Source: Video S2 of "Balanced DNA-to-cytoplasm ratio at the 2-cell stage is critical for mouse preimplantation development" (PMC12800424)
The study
The authors make parthenogenetic mouse embryos of different ploidy and cell size, changing the amount of DNA relative to cytoplasm, and follow their divisions and development in culture.

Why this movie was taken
To look at spindles and chromosomes in the second mitosis. Oocytes were injected with mRNA for EGFP-α-tubulin (microtubules) and histone H2B-mRFP1 (chromosomes). Left: three normal-sized haploid embryos (Hap), one per row, with printed labels. Right: a normal-sized diploid (Dip, top) and a half-sized haploid (Halved-Hap, bottom; made with the Arp2/3 inhibitor CK-666, relative ratio like Dip). Each has a merged view (apparently H2B cyan, tubulin magenta, bright-field grey) and tubulin alone in grey. White arrows are not explained; they probably mark the cell to follow. Fluorescence is a confocal Z-projection; bright-field is one mid-plane. The clock runs 0 to 180 min, probably from nuclear envelope breakdown as in the matching figure; frames seem about 15 min apart. Scale bar probably 20 µm.

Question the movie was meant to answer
How do the spindle, chromosomes and cell division behave during the second mitosis in each type of embryo?

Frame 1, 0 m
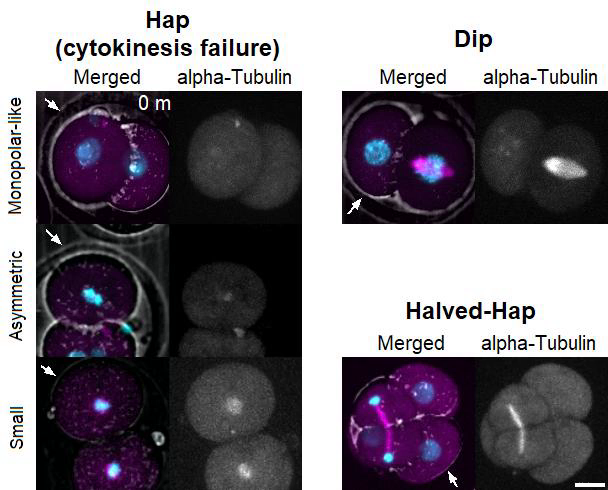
These are parthenogenetic mouse blastomeres at the second mitosis, when each cell of a two-cell embryo normally divides. Early mouse embryos lack centrioles, so from other work their spindles are known to self-assemble from microtubules nucleated around chromosomes and from scattered organising centres. The bipolar spindle then aligns and separates the chromosomes, and its midzone helps place the cleavage furrow. A normal-sized haploid has half the DNA of the diploid in a similar volume of cytoplasm; halving the cell restores the ratio. The comparison therefore asks whether too little chromatin per cytoplasm, rather than haploidy itself, compromises spindle and division.

The arrowed cells are at or near mitotic entry. In the diploid, H2B fills a round nucleus with coarse texture, suggesting condensing chromosomes, and tubulin shows only faint nearby foci; its sister, already ahead, has a strong bipolar spindle. The arrowed monopolar-like and halved-haploid cells also keep rounded nuclei without a spindle. The halved-haploid clump holds five chromatin bodies: the arrowed cell, an upper neighbour, a dim deeper nucleus, and a pair that has finished segregation and is joined by a long microtubule bundle. CK-666 can make mouse oocytes split into two similar cells (PMC3072972), so these are probably two half-sized haploids developing side by side, four blastomeres in all, with one already divided. The asymmetric and small haploids already have compact chromosomes, but only weak tubulin around them. The "cytokinesis failure" label gives the authors' outcome; no failure is visible yet.

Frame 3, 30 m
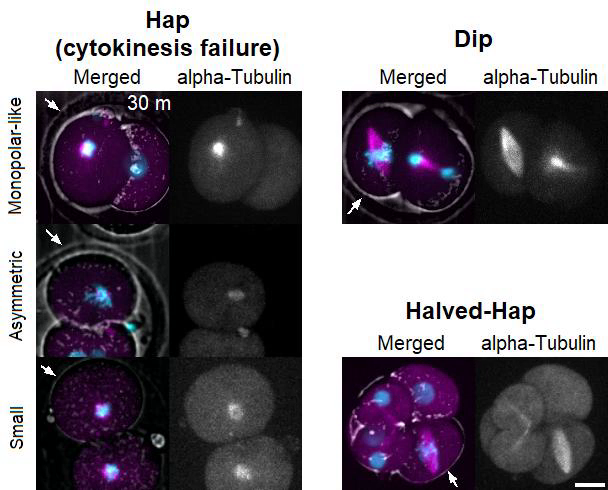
The diploid and the halved haploid build bipolar spindles within 30 minutes, while the normal-sized haploids do not make a comparable one. In the arrowed diploid cell, microtubules form a spindle by 15 minutes. It then lengthens, with chromosomes around its middle but not yet in a tight plate, so they are probably still congressing. Its sister has entered anaphase or later, with two chromatin masses joined by microtubules. The halved haploid goes from a compact tubulin mass to a long spindle, so a haploid chromosome set can support bipolarity in a smaller cell.

The monopolar-like cell also condenses its chromosomes and polymerises tubulin, but into one compact focus over the chromatin. Failed pole separation would explain this, though a spindle seen end-on could look similar. In the asymmetric cell, chromosomes scatter around a short, off-centre microtubule bar; the small spindle barely grows. Possibly, limited chromatin-driven nucleation is diluted in the larger cytoplasm. No cytokinesis failure is visible yet.

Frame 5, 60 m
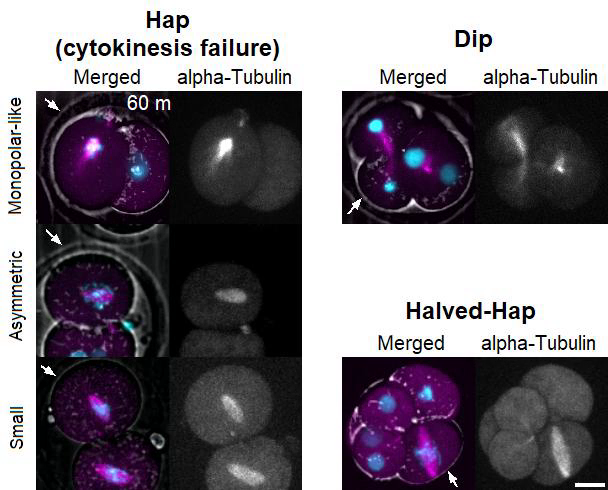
The diploid cell completes the step the others have not reached: it separates its chromosomes by 45 minutes, and by 60 minutes two compact chromatin masses lie far apart while a furrow cuts in between them. The remaining midzone microtubules narrow at the furrow, as expected if the ingressing cortex gathers them. Its sister has rebuilt round nuclei, with a small microtubule remnant between them.

The halved haploid keeps a long bipolar spindle with chromosomes around its middle but no anaphase, so restoring the ratio has not given it diploid timing here. The spindle checkpoint may still be sensing unattached chromosomes. Its upper neighbour condenses its chromatin, probably entering mitosis.

The asymmetric and small haploids now elongate their spindles, so the earlier shortfall was partly slow assembly. Chromosomes in the asymmetric cell still scatter around its spindle. The monopolar-like cell extends microtubules mainly to one side of its chromatin, favouring failed bipolarity over an end-on view.

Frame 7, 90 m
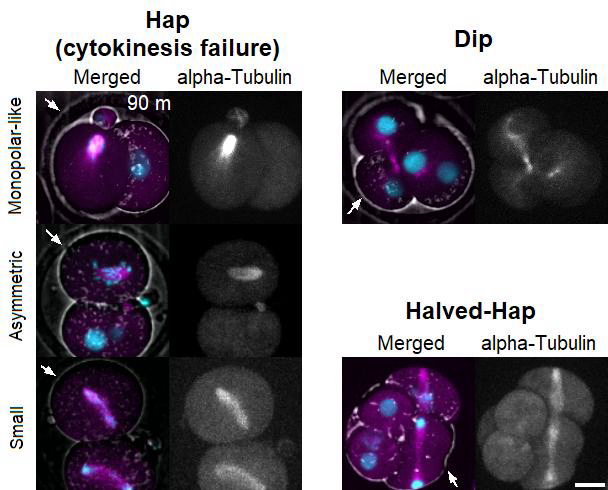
The halved haploid clears the delay and segregates its chromosomes: still around mid-spindle at 75 minutes, they form two compact masses at opposite ends of the cell by 90, joined by a long microtubule bundle. A haploid set can therefore drive bipolar anaphase in this smaller cell, though later than in the diploid. Its upper neighbour builds a long spindle with chromosomes near the middle. The deep, dim blastomere of this clump also seems to enter mitosis, because its round nucleus breaks into clumped chromatin and a small tubulin focus appears over it.

The small-spindle haploid probably also enters anaphase, but H2B stretches along its spindle, now about 35 µm long, instead of forming two clear masses, which would fit lagging or poorly aligned chromosomes; no furrow is visible. Its sister resolves chromatin to both ends of a curved spindle.

The asymmetric cell keeps scattered chromosomes around an off-centre spindle, and the monopolar-like cell keeps one microtubule focus over its chromatin. A checkpoint delay is possible, but the checkpoint is reported to be inefficient in two-cell mouse embryos (PMC10965688), so slow spindle assembly or slow cyclin B loss could also hold them.

In the diploid, daughter nuclei enlarge as chromatin decondenses, while midzone microtubules narrow into an intercellular bridge.

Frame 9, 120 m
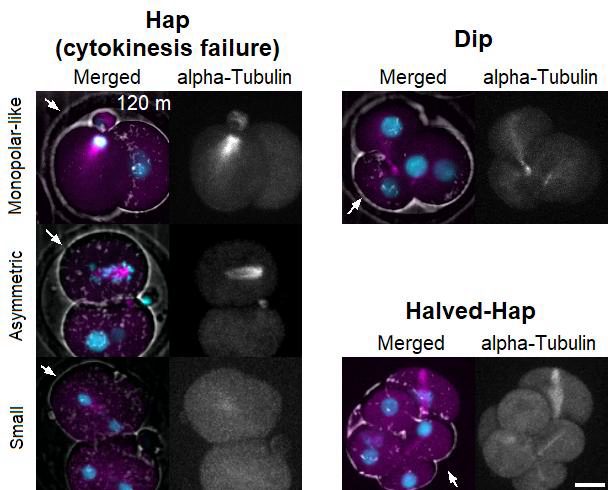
The small-spindle haploid now separates chromosome segregation from cell division. Its chromatin resolves into two compact masses by 105 minutes, so the stretched H2B at 90 minutes was probably early anaphase. By 120 minutes the masses are rounding into nuclei and the spindle has dispersed into a faint haze. The cell lengthens from about 58 to 64 µm, and its free cortex flattens into a shallow dent, roughly 2 µm deep, on one side near the spindle's midplane, but no furrow cuts between the masses. Its midzone never gathers into a tight bundle, so it may have signalled only weakly and locally to the cortex. If no furrow follows, the cell will be binucleate.

The halved haploid furrows across a compact midzone by 105 minutes and by 120 has two rounded daughters with swelling nuclei, so a haploid set can support cytokinesis in less cytoplasm. Its upper and deep neighbours stay in mitosis.

In the monopolar-like cell, chromatin draws into one dense mass near the cortex while microtubules fan out to one side; mitotic exit without segregation is possible. In Plk4-depleted mouse embryos, monopolar asters also move to the cortex before abnormal exit (PMC3898710). The asymmetric cell's spindle tapers away from one brighter end, and its chromosomes remain scattered.

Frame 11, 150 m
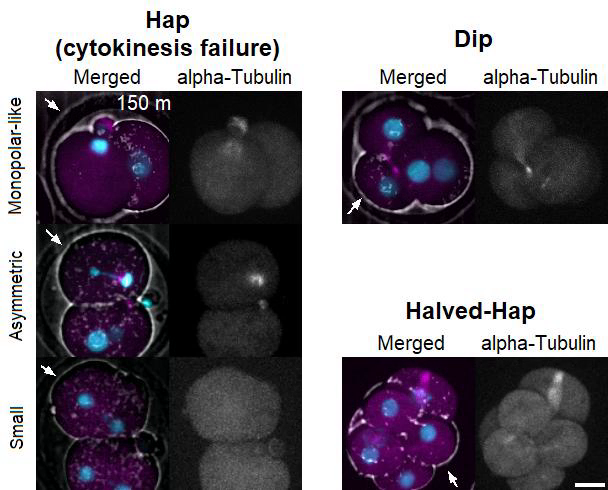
The normal-sized haploids now leave mitosis without dividing, by three different routes. In the monopolar-like cell, the microtubule fan disperses by 150 minutes and the chromatin swells as one rounded mass beside the cortex. With no segregation, both chromatid sets probably enter one nucleus, doubling the cell's ploidy. This supports the exit suggested earlier, perhaps by slippage past the checkpoint.

The asymmetric cell abruptly enters anaphase by 135 minutes, after long chromosome scatter. A large chromatin mass gathers at the microtubule-rich pole and a much smaller one at the other, still joined by a thin H2B bridge. Misattached chromosomes could produce both the bridge and the unequal split. Its microtubules then shrink to an aster at the larger mass, leaving no visible midzone bundle to direct a furrow, and none forms.

The small-spindle haploid loses its tubulin haze and remains one cell with two nuclei, keeping only the shallow one-sided dent in its cortex. A small, faint H2B body stays between its nuclei from 135 minutes, probably chromatin left behind in anaphase, so its segregation may not have been clean. The halved haploid's daughters stay separate as their microtubule bundle dissolves. Its upper neighbour still holds a spindle about 34 µm long and the deep blastomere a small tubulin focus, so both remain in mitosis.

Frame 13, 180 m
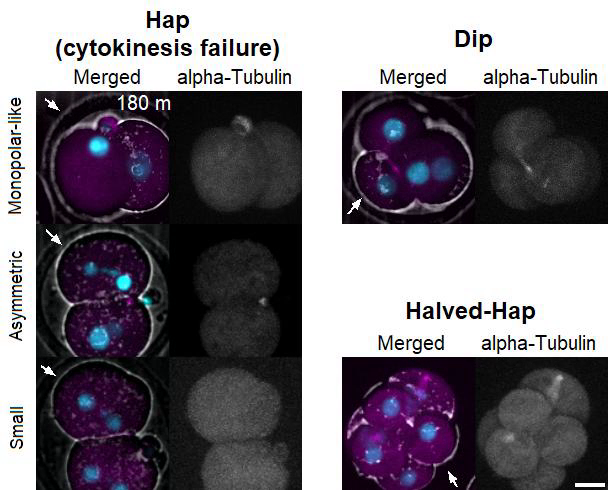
The three normal-sized haploid cells settle into interphase undivided. In the asymmetric cell, the remaining aster fades by 165 minutes and is gone by 180, while the larger chromatin mass rounds into a nucleus and the smaller one loosens. The H2B bridge thickens and blurs, with a possible gap beside the smaller mass, so the trapped chromatin is probably decondensing where it lies and may form extra nuclear fragments. With no furrow, these unequal sets share one cytoplasm. The monopolar-like cell keeps one nucleus, which swells from about 10.5 to 12.5 µm across, and the small-spindle cell keeps two with the small H2B body between them, so different spindle defects all leave unreduced DNA in one cell.

The diploid keeps a thin microtubule bridge between separate daughters, so abscission is probably unfinished. The arrowed halved haploid's daughters also remain separate, supporting a role for the DNA-to-cytoplasm ratio. Its upper neighbour has not left mitosis: a shortened spindle of about 22 µm persists at 180, about two hours after its chromosomes condensed. Its H2B spreads into two dim patches by 165, which could be a late anaphase tilted out of view or chromosomes still scattered. The deep blastomere also keeps its tubulin focus, so a smaller cell may not guarantee prompt mitosis.

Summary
Blastomeres build spindles around condensed chromosomes, and the anaphase midzone normally helps the cortex place a furrow. The arrowed diploid cell had a bipolar spindle by 15 minutes, segregated by 45 and was furrowing at 60; its daughters stayed linked by a microtubule bridge at 180. The arrowed halved haploid also built a long bipolar spindle, but segregated only by 90 minutes. It was furrowing by 105 and had two separate daughters by 120.

The three normal-sized haploid cells left mitosis undivided. The monopolar-like cell kept one microtubule focus over its chromatin and re-formed a single nucleus beside the cortex by 150. The asymmetric cell held scattered chromosomes until it entered anaphase near 135, leaving unequal masses joined by an H2B bridge. The small-spindle cell segregated most chromatin by 105, but its cortex made only a shallow one-sided dent; it became binucleate, with a small H2B body between the nuclei. One plausible cause is too little chromatin to organise microtubules in that cytoplasm, but the movie does not test this.

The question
The movie answers this partly. It clearly shows three routes to undivided haploid cells: no segregation from a monopolar-like spindle (60–150 minutes), unequal, bridged segregation (135–180), and segregation without a complete furrow (90–150). The diploid (45–60) and halved haploid (90–120) segregate on bipolar spindles and divide, so haploidy alone does not prevent division. This fits a role for the DNA-to-cytoplasm ratio.

The haploids were chosen as failures, however: a companion movie of the study shows a normal-sized haploid blastomere that segregates and cleaves. Each comparison group here has one embryo, so the movie gives no failure rates. Nor does it show why furrows are missing, since neither actomyosin nor midzone signalling is labelled; in the study's anillin movie, one failing haploid gathers anillin in cortical patches without a complete ring. The halved haploid's late anaphase, and its upper and deep neighbours still in mitosis at 180 minutes, suggest rescue may be incomplete.

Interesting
1. The halved haploid reaches anaphase about 45 minutes after the diploid despite its restored ratio, at about the same clock time as the small-spindle haploid. In the companion movie, diploid blastomeres segregate about 30 minutes after condensing, and two clearly followed halved haploids take about 45 and 75. Haploid chromosomes may be slower to align, or CK-666 may have lasting effects. A stronger checkpoint in small cells is less likely, since shrinking two-cell blastomeres did not change their response to low nocodazole (PMC10889803). Confidence is low with so few cells and 15-minute steps. Time anaphase in many embryos, with Mad2 imaging, Mps1 inhibition and halving without CK-666.

2. The asymmetric cell's neighbour already contains two H2B bodies at 0 minutes, and a large and a faint nucleus from 90. It may have failed an earlier division or formed a micronucleus; its cropped view and the projection leave this moderately uncertain. Track lineages from the one-cell stage with a membrane marker and count chromosomes.

3. Both diploid cells keep a microtubule bundle at 180 minutes, two hours or more after segregating, whereas both halved-haploid bundles fade within about an hour: the earlier pair's by 60 minutes and the arrowed cell's by 150. In other work, such bridges organise interphase microtubules in mouse embryos, so smaller cells might lose this structure sooner. Persistence is clear; the difference is tentative, because brighter cytoplasmic tubulin in the halved haploid could hide a thin bridge. Image CAMSAP3 and abscission markers across sizes and ploidies.

